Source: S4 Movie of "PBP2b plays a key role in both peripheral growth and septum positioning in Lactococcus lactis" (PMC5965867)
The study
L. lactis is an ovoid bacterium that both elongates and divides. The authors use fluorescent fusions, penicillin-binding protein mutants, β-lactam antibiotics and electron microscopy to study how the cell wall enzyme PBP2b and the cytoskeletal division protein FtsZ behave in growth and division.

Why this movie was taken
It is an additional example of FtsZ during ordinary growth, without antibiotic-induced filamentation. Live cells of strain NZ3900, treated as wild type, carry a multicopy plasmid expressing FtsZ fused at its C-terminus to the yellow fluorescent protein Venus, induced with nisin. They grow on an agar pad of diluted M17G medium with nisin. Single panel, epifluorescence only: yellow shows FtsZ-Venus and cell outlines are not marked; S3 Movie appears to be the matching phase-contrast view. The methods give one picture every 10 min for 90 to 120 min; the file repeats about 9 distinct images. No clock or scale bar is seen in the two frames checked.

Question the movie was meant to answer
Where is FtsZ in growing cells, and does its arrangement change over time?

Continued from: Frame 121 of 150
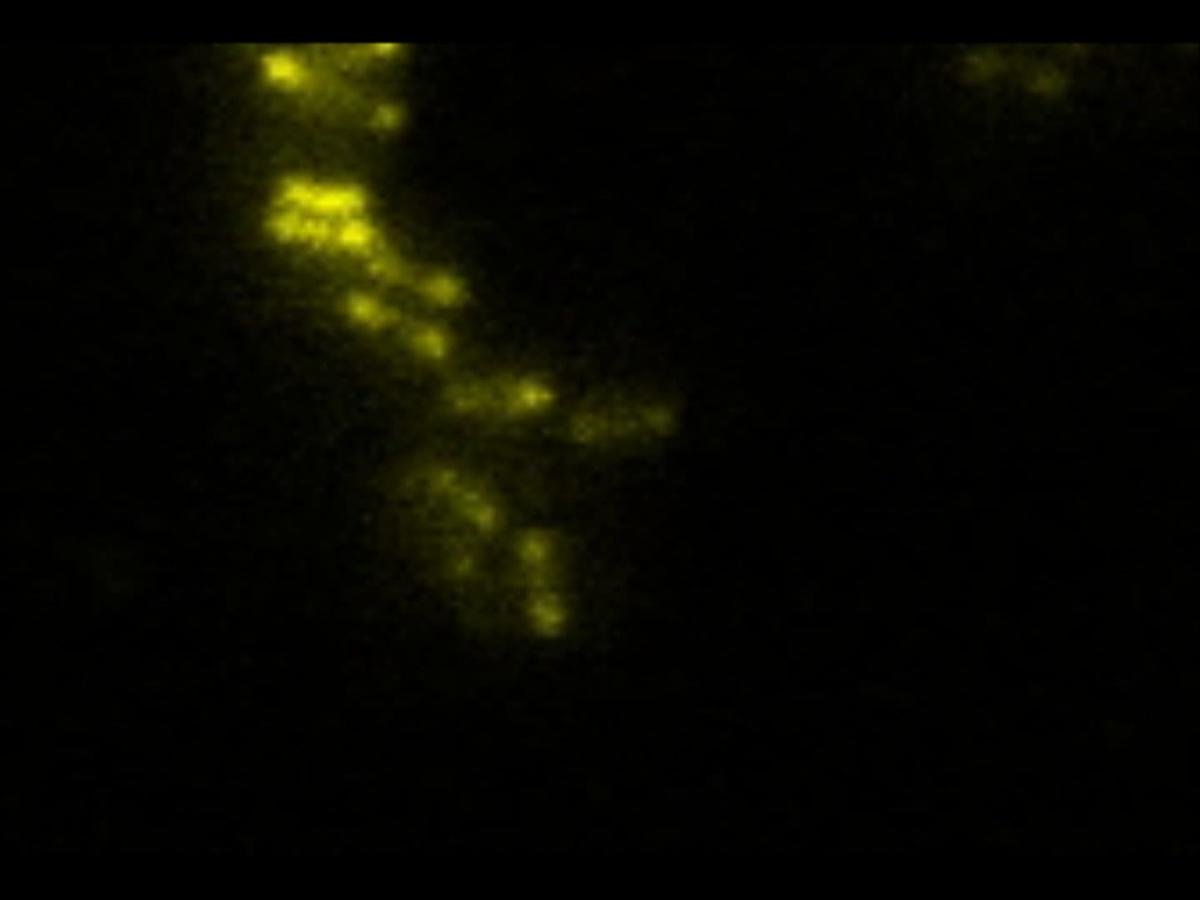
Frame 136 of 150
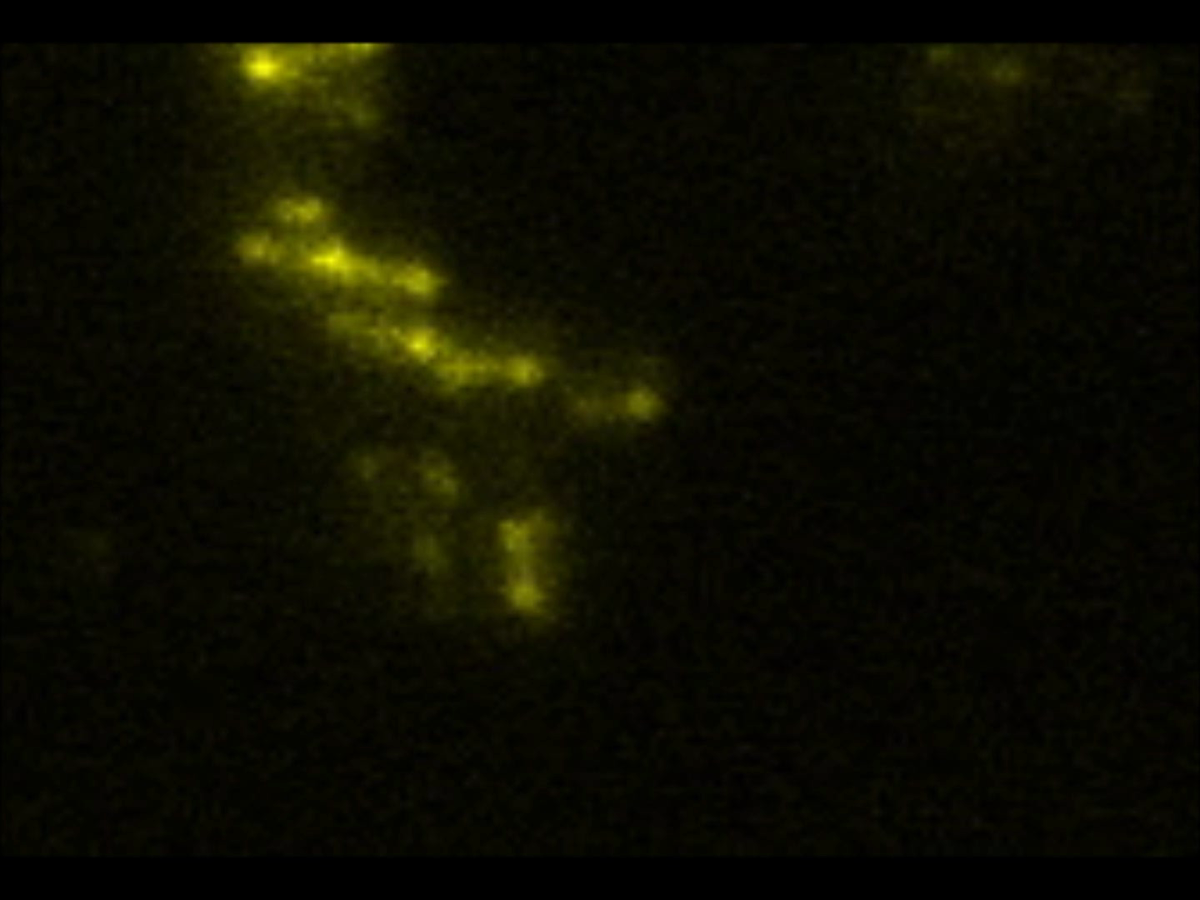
FtsZ in the upper group's lowest pair now looks uneven, with one ring probably constricting while its partner stays open. The upper bar is roughly 40% shorter, its edge foci have drawn together, and the gap below it has widened. The phase-contrast view shows a deep new cleft close to this shorter bar, cutting a small cell off the end of the group. The shorter bar is therefore probably the old septal ring, while its partner moves toward the equator of the small cell and now touches the isolated cell's ring.

The isolated cell's two full-width rings separate by about another quarter and lie on either side of its midpoint, consistent with wall insertion between them. In the lower group, the foci of the upper sister's ring are about a quarter closer, and its phase-contrast outline has gained a waist at that place, so this ring is probably constricting too.

The tilted cell has also divided almost through in phase contrast. FtsZ keeps a full-width ring in its upper daughter, while the old septal ring is no longer traceable as a bar. Dim foci remain near the junction and at the edge of the lower daughter, probably remnants of the old ring and part of a new one.

Some cells lengthen by about 20% here, against 2-7% per step before, so this interval was probably longer than 10 min and the changes need not be sudden.

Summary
FtsZ assembles beneath the membrane into a ring that recruits septal wall enzymes. In *L. lactis* and other ovoid bacteria, wall made near midcell also elongates the cell. The file holds ten distinct images. Taking 15 frames as about 10 min, frames 16 to 136 span at least roughly 80 min; cells lengthen so much in the last step that it was probably longer.

In the lower group, the middle ring narrowed from frame 16 to 31 and was gone by frame 46, while FtsZ persisted in flanking assemblies near the daughter equators. These moved apart through frame 76 as wall apparently grew between them. By frame 91 (about 50 min after frame 16), the lowest daughter had swung about 55°, consistent with separation.

The tilted cell repeated this. Its rings moved apart, a faint third assembly appeared by frame 61, and the ring at its waist narrowed by about 40% between frames 91 and 121. By frame 136 the cell had divided almost through.

The isolated cell's single ring broadened from frame 46, became nearly double by frame 76, and formed two full-width rings by frame 106 that continued separating to frame 136. The upper group's lowest ring also split by frame 106. By frame 136 one of its bars was about 40% shorter and lay close to a new cleft, probably an old septal ring constricting while its partner moved away.

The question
FtsZ sits mainly in transverse bars with brighter ends, as expected for rings seen side-on, plus a weaker unassembled pool. Aligned with the matching phase-contrast view, these bars lie near midcell, at waists where cells are dividing, or near the middle of each future daughter. The arrangement changes: rings at waists narrow and vanish between flanking rings (frames 16 to 46; frames 91 to 136), and single rings resolve into separating pairs (frames 46, 76, 106 and 136).

The movie answers the question largely. Limits are the approximate alignment of the two views, few cells, steps of about 10 min or more, variable brightness, haze and tilt. The induced plasmid fusion may not reflect native FtsZ exactly.

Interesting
1. FtsZ rings seem to split at full width, before visible constriction (isolated cell, frames 46 to 106). FtsZ may start moving toward daughter equators early, as nascent rings do in *S. pneumoniae* [PMC6386697], and one ring can stay behind and constrict later (tilted cell; upper group). Confidence is moderate: the companion S2 movie also shows single bars becoming pairs, but a small central ring could be hidden. Three-dimensional super-resolution imaging every minute, with a septal wall label, would test it.

2. The lowest daughter rotated mostly within one interval (frames 76 to 91), and the phase-contrast view shows the whole cell turning against its sister. Cell separation may be abrupt, with wall hydrolases such as AcmA, which is needed for normal cell separation [PMC3738550], opening one side of the septum first. Confidence is high for rotation and low for cause. Fast phase-contrast imaging of wild-type and *acmA* mutant cells would test it.

3. Neighbouring cells differed greatly in FtsZ-Venus brightness, yet most rings had similar widths (frames 16 and 46). Cell diameter probably sets ring width, so extra fusion may thicken rings or remain unassembled. Confidence is moderate for the pattern and low for tolerance of excess FtsZ. Nisin titration against a single-copy native-locus fusion, measuring ring intensity and division timing, would test it.

